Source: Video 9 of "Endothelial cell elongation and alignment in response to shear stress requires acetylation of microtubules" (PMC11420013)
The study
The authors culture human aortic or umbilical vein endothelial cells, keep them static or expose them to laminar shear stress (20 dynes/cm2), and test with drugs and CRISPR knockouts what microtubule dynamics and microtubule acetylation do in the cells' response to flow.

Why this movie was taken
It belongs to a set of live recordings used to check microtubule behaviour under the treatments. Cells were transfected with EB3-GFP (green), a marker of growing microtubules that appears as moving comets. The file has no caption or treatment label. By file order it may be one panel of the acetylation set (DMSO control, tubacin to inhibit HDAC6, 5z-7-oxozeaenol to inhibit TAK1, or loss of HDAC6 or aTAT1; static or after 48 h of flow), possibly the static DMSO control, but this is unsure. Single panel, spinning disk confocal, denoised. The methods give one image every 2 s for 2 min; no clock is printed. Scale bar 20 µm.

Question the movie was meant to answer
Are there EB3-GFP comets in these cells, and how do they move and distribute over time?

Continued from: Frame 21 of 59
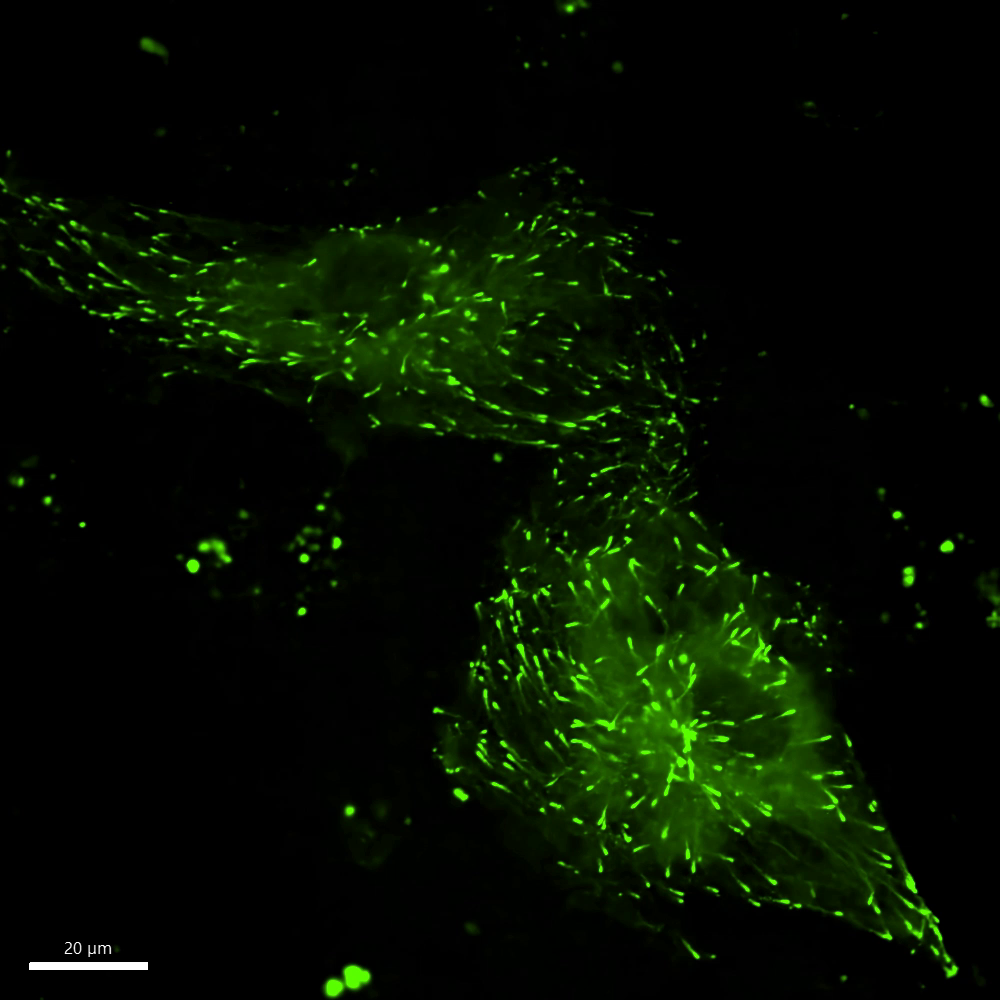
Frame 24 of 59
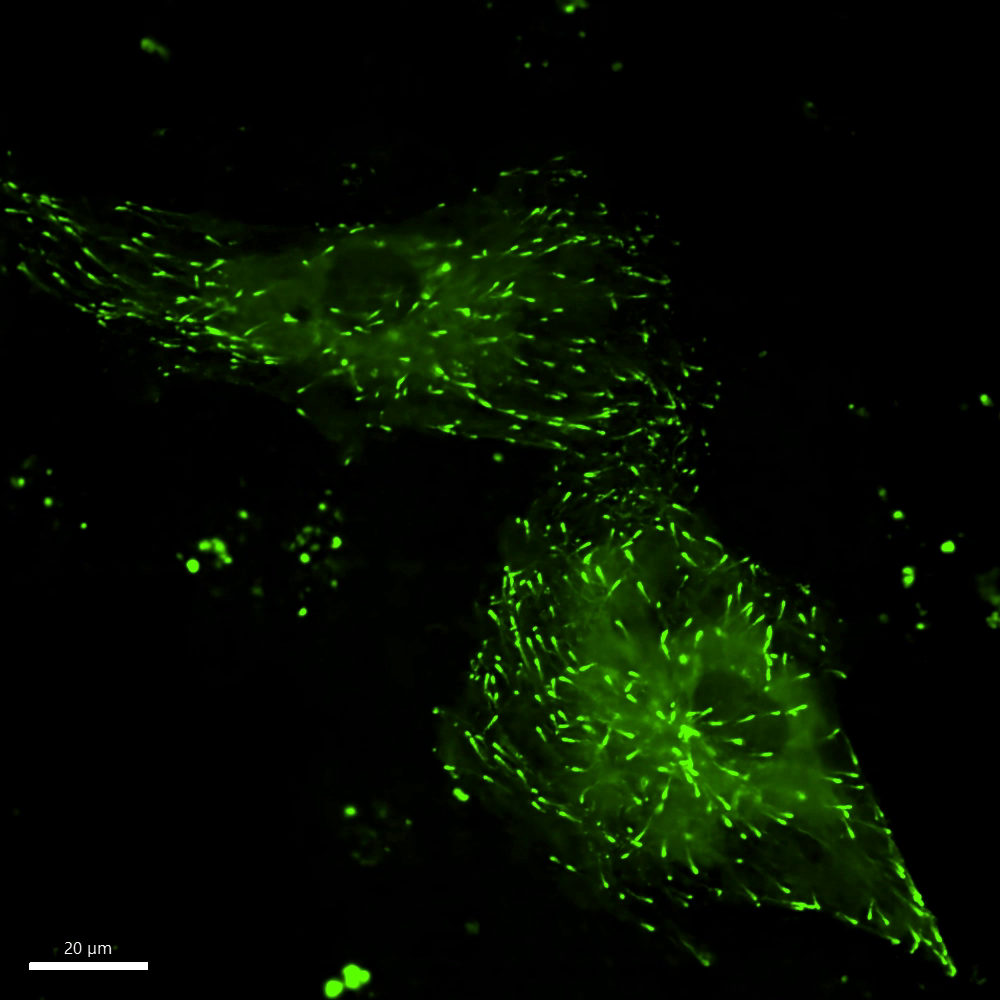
The lower cell's centrosome keeps seeding microtubules from the same point, with short arms now leaving both across the nucleus and toward the tapering side. Successive comets crossing the nucleus fall along one line, so later plus ends probably follow an earlier microtubule. The leading one, already past the nucleus, gains only about 2–2.5 µm (roughly 0.4 µm/s at 2 s per image), slower than the tip measured there before. This supports slowing toward the cell edge, although interior speeds have also varied.

Along the broad free margin, many comets run nearly parallel to the edge rather than straight into it, heads toward the cell contact. Microtubules there have probably bent along the cortex or follow neighbours, which would let them keep growing after reaching the periphery.

In the upper cell, comets now appear around a small, dim protrusion of its lower edge that held only diffuse signal before, so plus ends are probably exploring it. Neither cell visibly changes its overall shape.

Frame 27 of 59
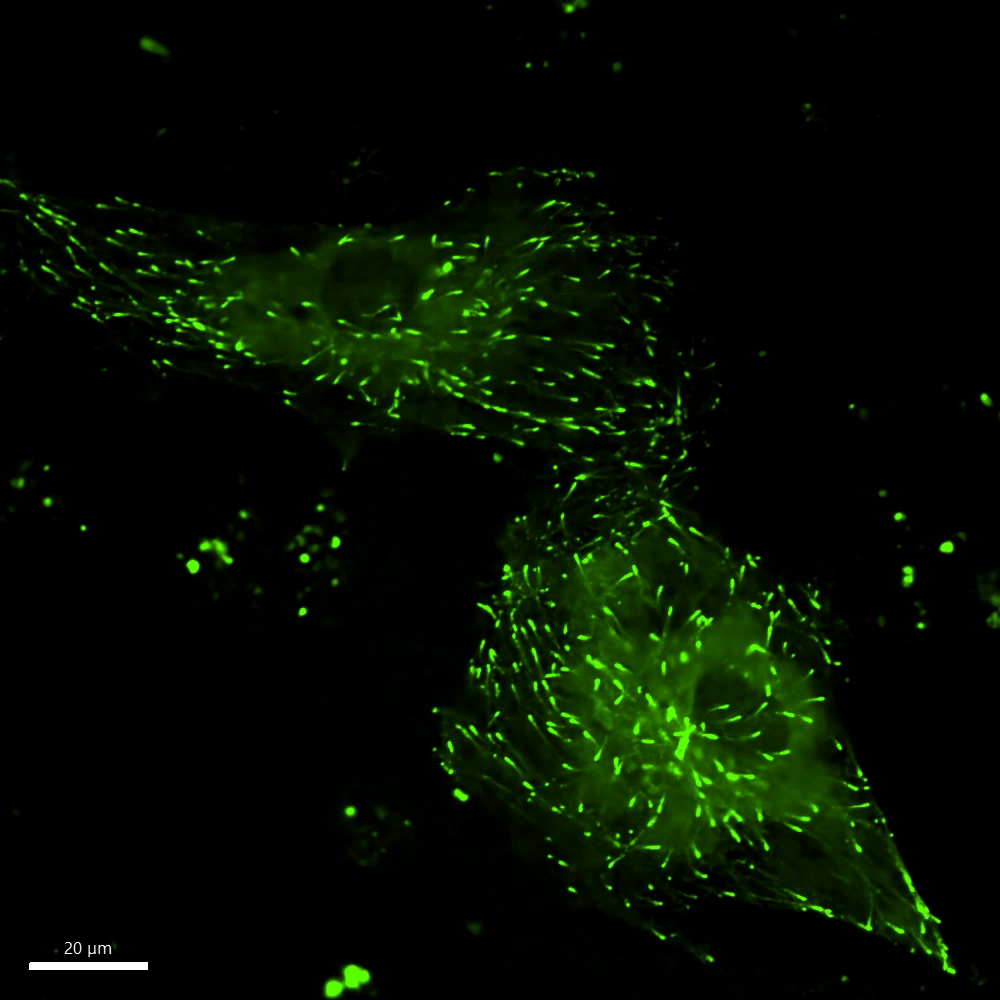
The lower cell's centrosome releases one batch of microtubules and starts another. A tight chain of comets leaving its tapering side opens into separate plus ends, while the focus becomes a bright bar a few micrometres long, probably several new tips overlapping before they spread. The focus has not moved, so this fits repeated nucleation at a stable organizing centre; starts that are independent of one another would sometimes overlap like this by chance. Comets still follow one another across the nucleus, spaced out in single file and each gaining about 3 µm (0.45–0.5 µm/s at 2 s per image), so followers keep pace with their leaders.

Below its nucleus, the upper cell now has short comets fanning toward the lower edge as well as lengthwise ones. Microtubules probably start from a perinuclear site there, such as the Golgi or a centrosome, although local turning of existing tips could look the same. The small protrusion keeps only a faint streak near its end, so its exploration by plus ends appears brief.

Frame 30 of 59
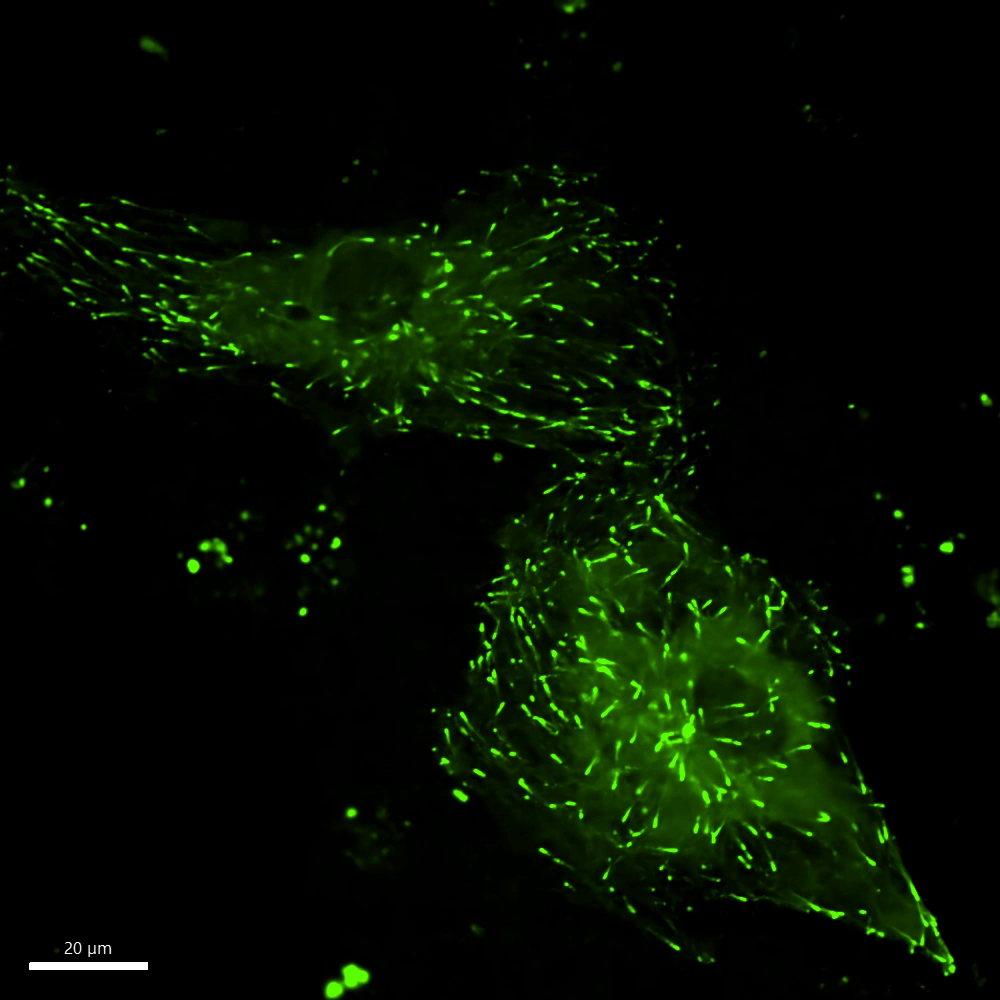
The lower cell's centrosome has released the batch of microtubules it was building. The bright bar first splits, then its outer arm separates from the focus, leaving a compact spot with distinct comets on the tapering side. This supports overlapping new tips as the source of the bar rather than movement of the centrosome. The outer end advances about 4 µm (0.6–0.7 µm/s at 2 s per image), if the same tips were followed. Short new arms now point toward the free margin, so seeding continues as the last batch leaves.

In the upper cell, comets crowd around a region beneath the nucleus and still spread toward the lower edge, modestly strengthening the case for a perinuclear organizing site, although it is less focused than its neighbour's centrosome. A curved streak follows the opposite nuclear edge, probably growth bending around the nucleus. The small protrusion has lost its end streak while comets remain at its base, consistent with transient exploration.

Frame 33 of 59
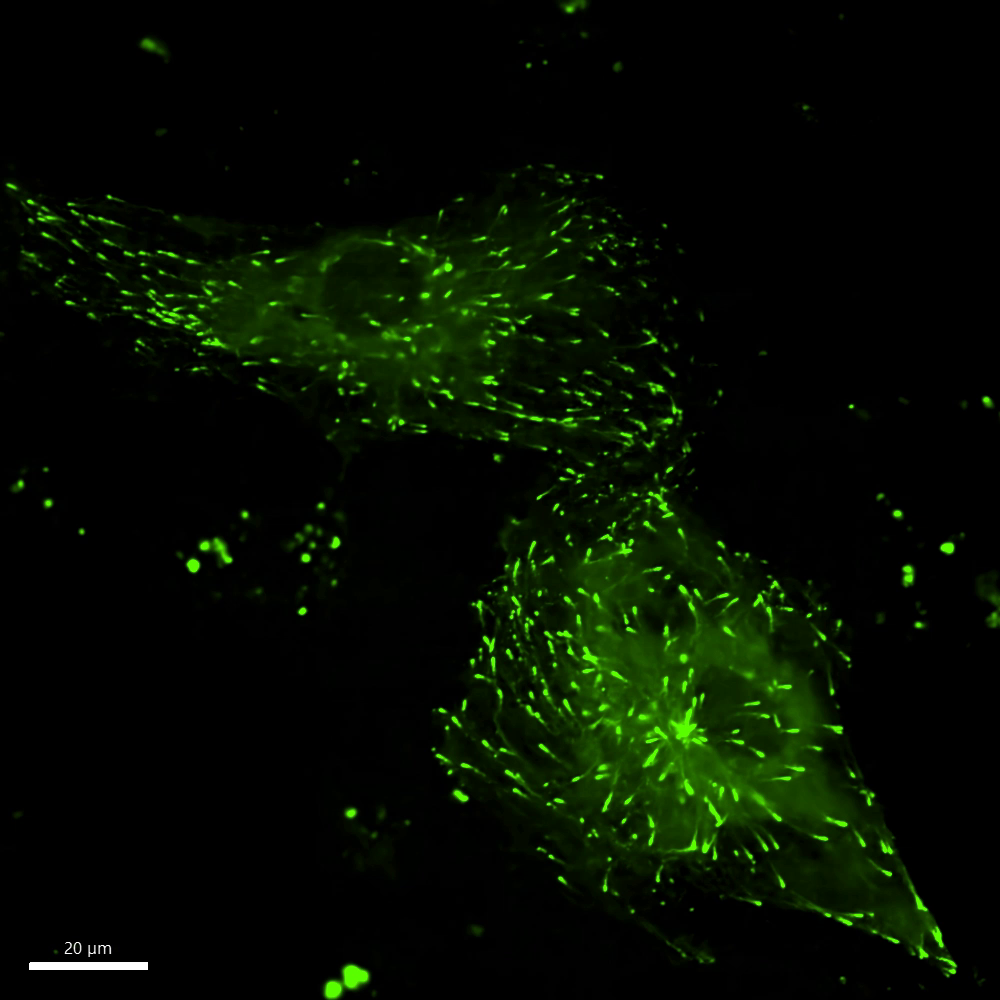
The lower cell's centrosome has started its next round of microtubule growth, this time in nearly every direction. Its compact focus gains short arms and by now is a full star of outward-pointing EB3 comets, while the earlier batch has moved off toward the tapering side. The directional imbalance seen before is therefore probably chance or brief variation, not a lasting bias of the organizing centre.

Near that cell's lower margin, one comet runs parallel to the edge as radial comets approach it. It advances about 3 µm (0.5–0.6 µm/s at 2 s per image), so growth along the periphery need not be slow. The tip is probably following the cortex or another microtubule.

In the upper cell, the comets crowded beneath the nucleus have spread and lie more lengthwise, yet new ones still set out from the same point and lead away from it. That favours a persistent perinuclear organizing site with fewer tips leaving at this moment. Growth still curves around the opposite nuclear edge, where the streak has moved on.

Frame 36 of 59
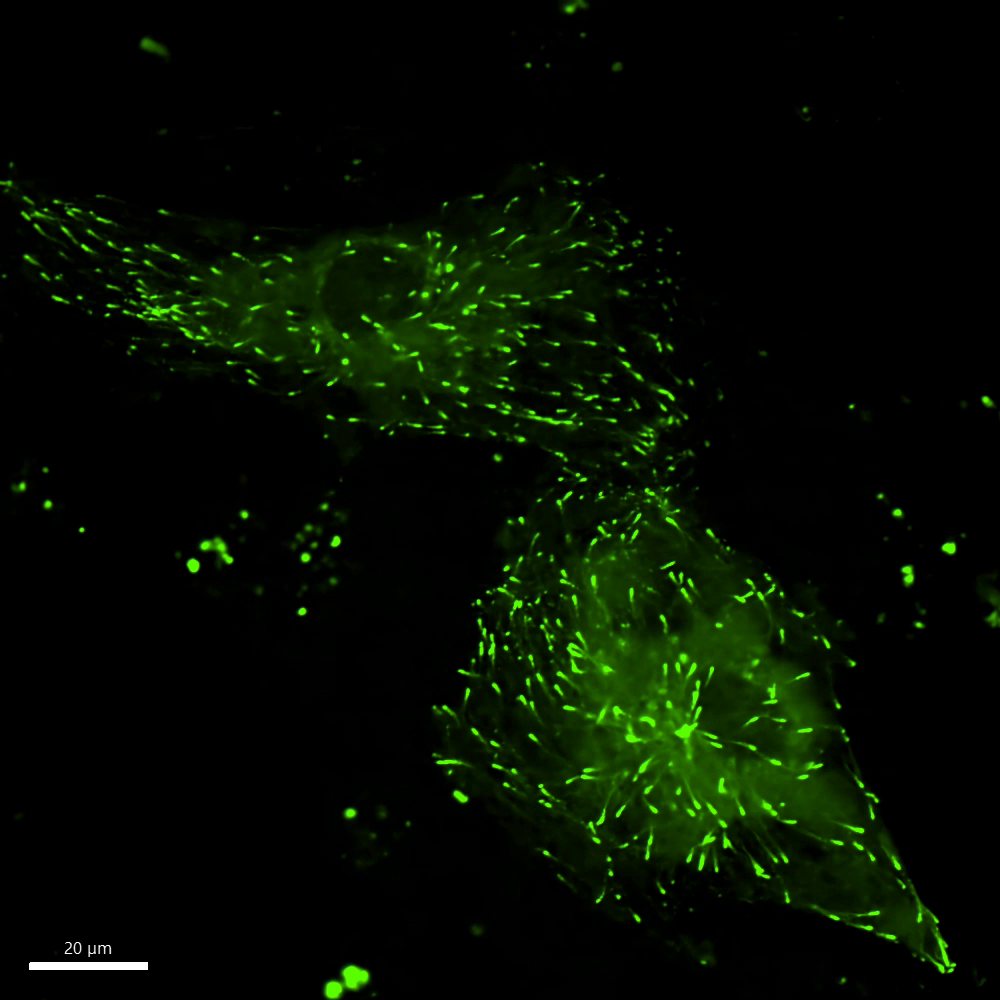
The lower cell's centrosome launches the star it had just assembled, sending plus ends outward on several headings and leaving a smaller focus with a fresh arm toward the nucleus. The clearest group is a fan of about four EB3 comets heading toward the cell contact. They now lie almost level, about 12 µm from the focus, but they reach that line from different distances: the comet nearest the nucleus gains nearly 5 µm while the one farthest from it gains about 2.5 µm. The alignment is therefore a passing one and does not show that these microtubules started together. The round spot they approach stays put, supporting an aggregate or vesicle rather than a growing tip.

On the free-margin side, a short hooked figure forms near the focus, probably comets crossing or one microtubule bending around an obstacle. Comets reach the tapering tip without extending it.

The upper cell's streak around its nucleus has broken up, so that curved growth was brief. The file along the edge toward the contact persists, strengthening the case for a lasting guiding bundle.

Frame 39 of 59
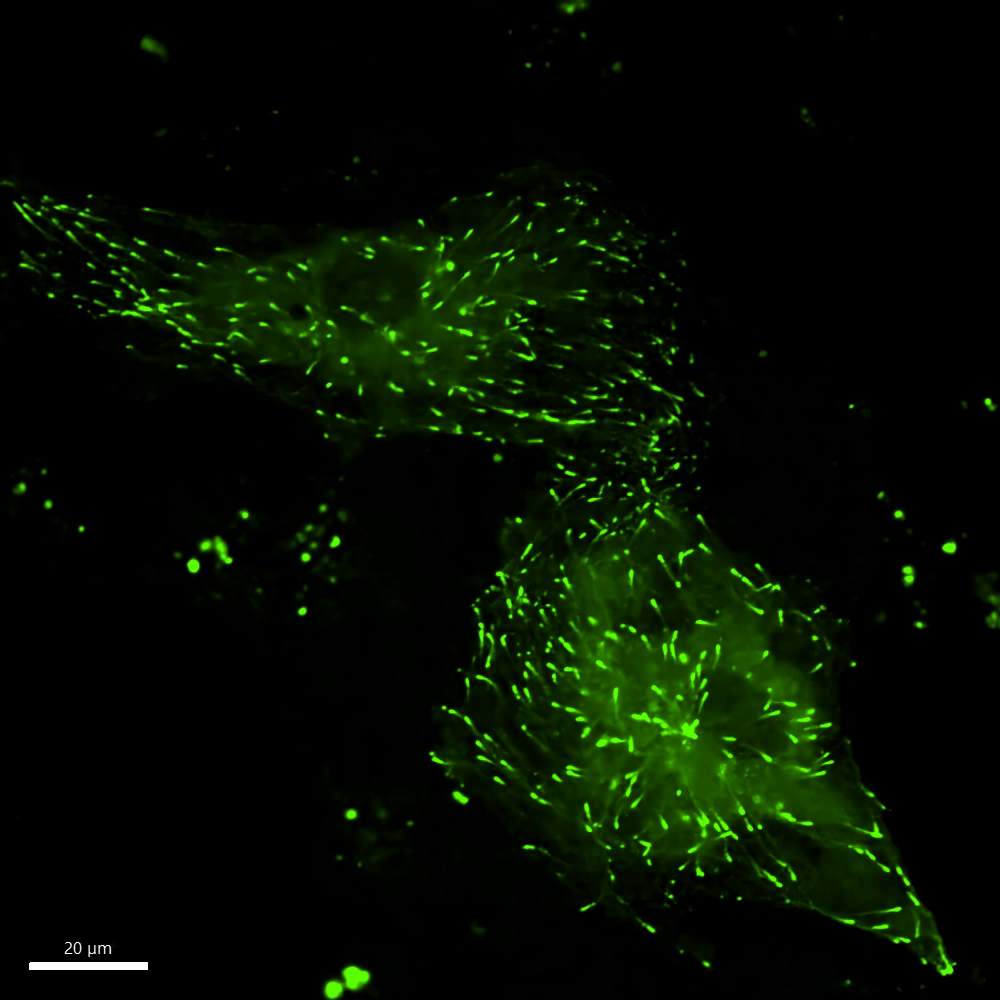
The lower cell's centrosome sends new growth toward the free margin, while fewer new EB3 comets leave toward the lower margin. An arm lengthens from the fixed focus and then breaks into a chain of separate comets. Meanwhile, the plus ends that left earlier toward the lower margin move on, leaving a sparse zone behind them. With only a few starts per direction in these seconds, independent nucleation events could leave such a gap by chance.

The hooked figure condensed and then opened into comets moving outward, so it was probably tips crossing rather than a microtubule bent around an obstacle. The fan heading for the contact advanced about 3–4 µm (roughly 0.5–0.65 µm/s at 2 s per image), with some tips now past the stationary round spot. Beyond the nucleus, several comets collect side by side near the margin, still pointing outward and still advancing, as a group of microtubules arrives there.

The upper cell's file toward the contact persists, so its guiding bundle probably does too.

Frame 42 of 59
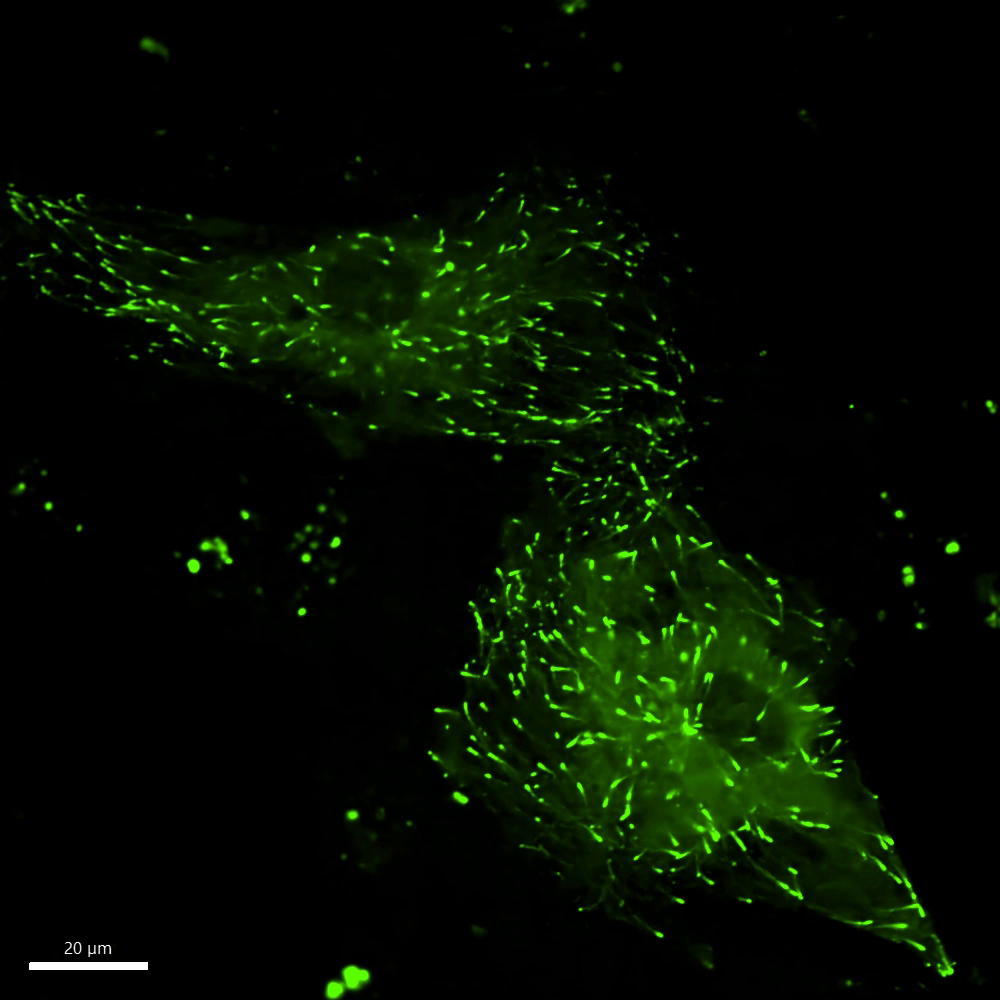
The lower cell's centrosome releases the arm it had been building toward the free margin. The arm becomes separate outward-moving EB3 comets, leaving a more compact focus with short new arms. Only a few comets enter the sparse sector facing the lower margin, so seeding there has barely recovered. One tip crossing the nucleus gains about 3 µm (roughly 0.5 µm/s at 2 s per image), so interior growth remains brisk.

Beyond the nucleus, the comets grouped side by side are still travelling outward, most by 2–3.5 µm, so arrival near the margin has not yet stopped them; only one of the outermost has dropped to about 1 µm. Toward the lower edge, one comet gains only 1–2 µm, while the comet that marked the end of a thin extension fades to a dim patch. These last observations fit slowing and termination of growth at the cortex itself, although drift out of focus could also cause the fading.

The upper cell keeps its file of plus ends toward the contact; its small protrusion holds only diffuse signal, so plus ends have not re-entered it.

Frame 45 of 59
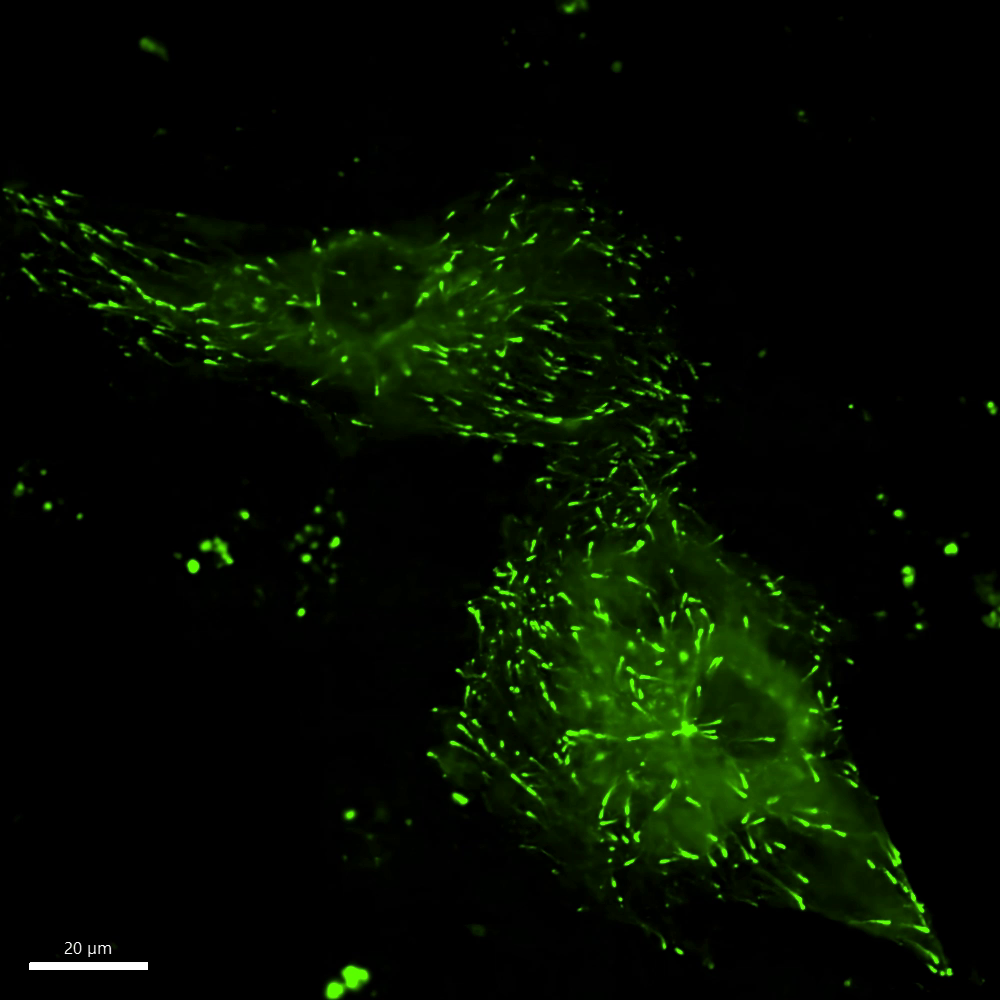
The lower cell's centrosome is now feeding microtubules along a common line toward the free margin. The separated comets there become a near-continuous file about 20 µm long, starting at the fixed focus. Because successive plus ends keep the same heading, they probably follow one another or a bundle. Short new arms also enter the nuclear region, where a leading tip gains about 3.5 µm (0.6 µm/s at 2 s per image). The sector facing the lower margin stays empty near the focus, so seeding has not recovered there.

Beyond the nucleus, most of the comets that had been advancing together now slow at the margin, several gaining less than 2 µm, and shrink to small spots or disappear within a few seconds, while interior comets stay long. This strengthens the case that growth slows and ends at the cortex. The compact signal at the tapering tip also breaks into smaller spots, which fits transient arriving plus ends better than a fixed deposit.

The upper cell keeps its file toward the contact, and plus ends reach only the base of its small protrusion.

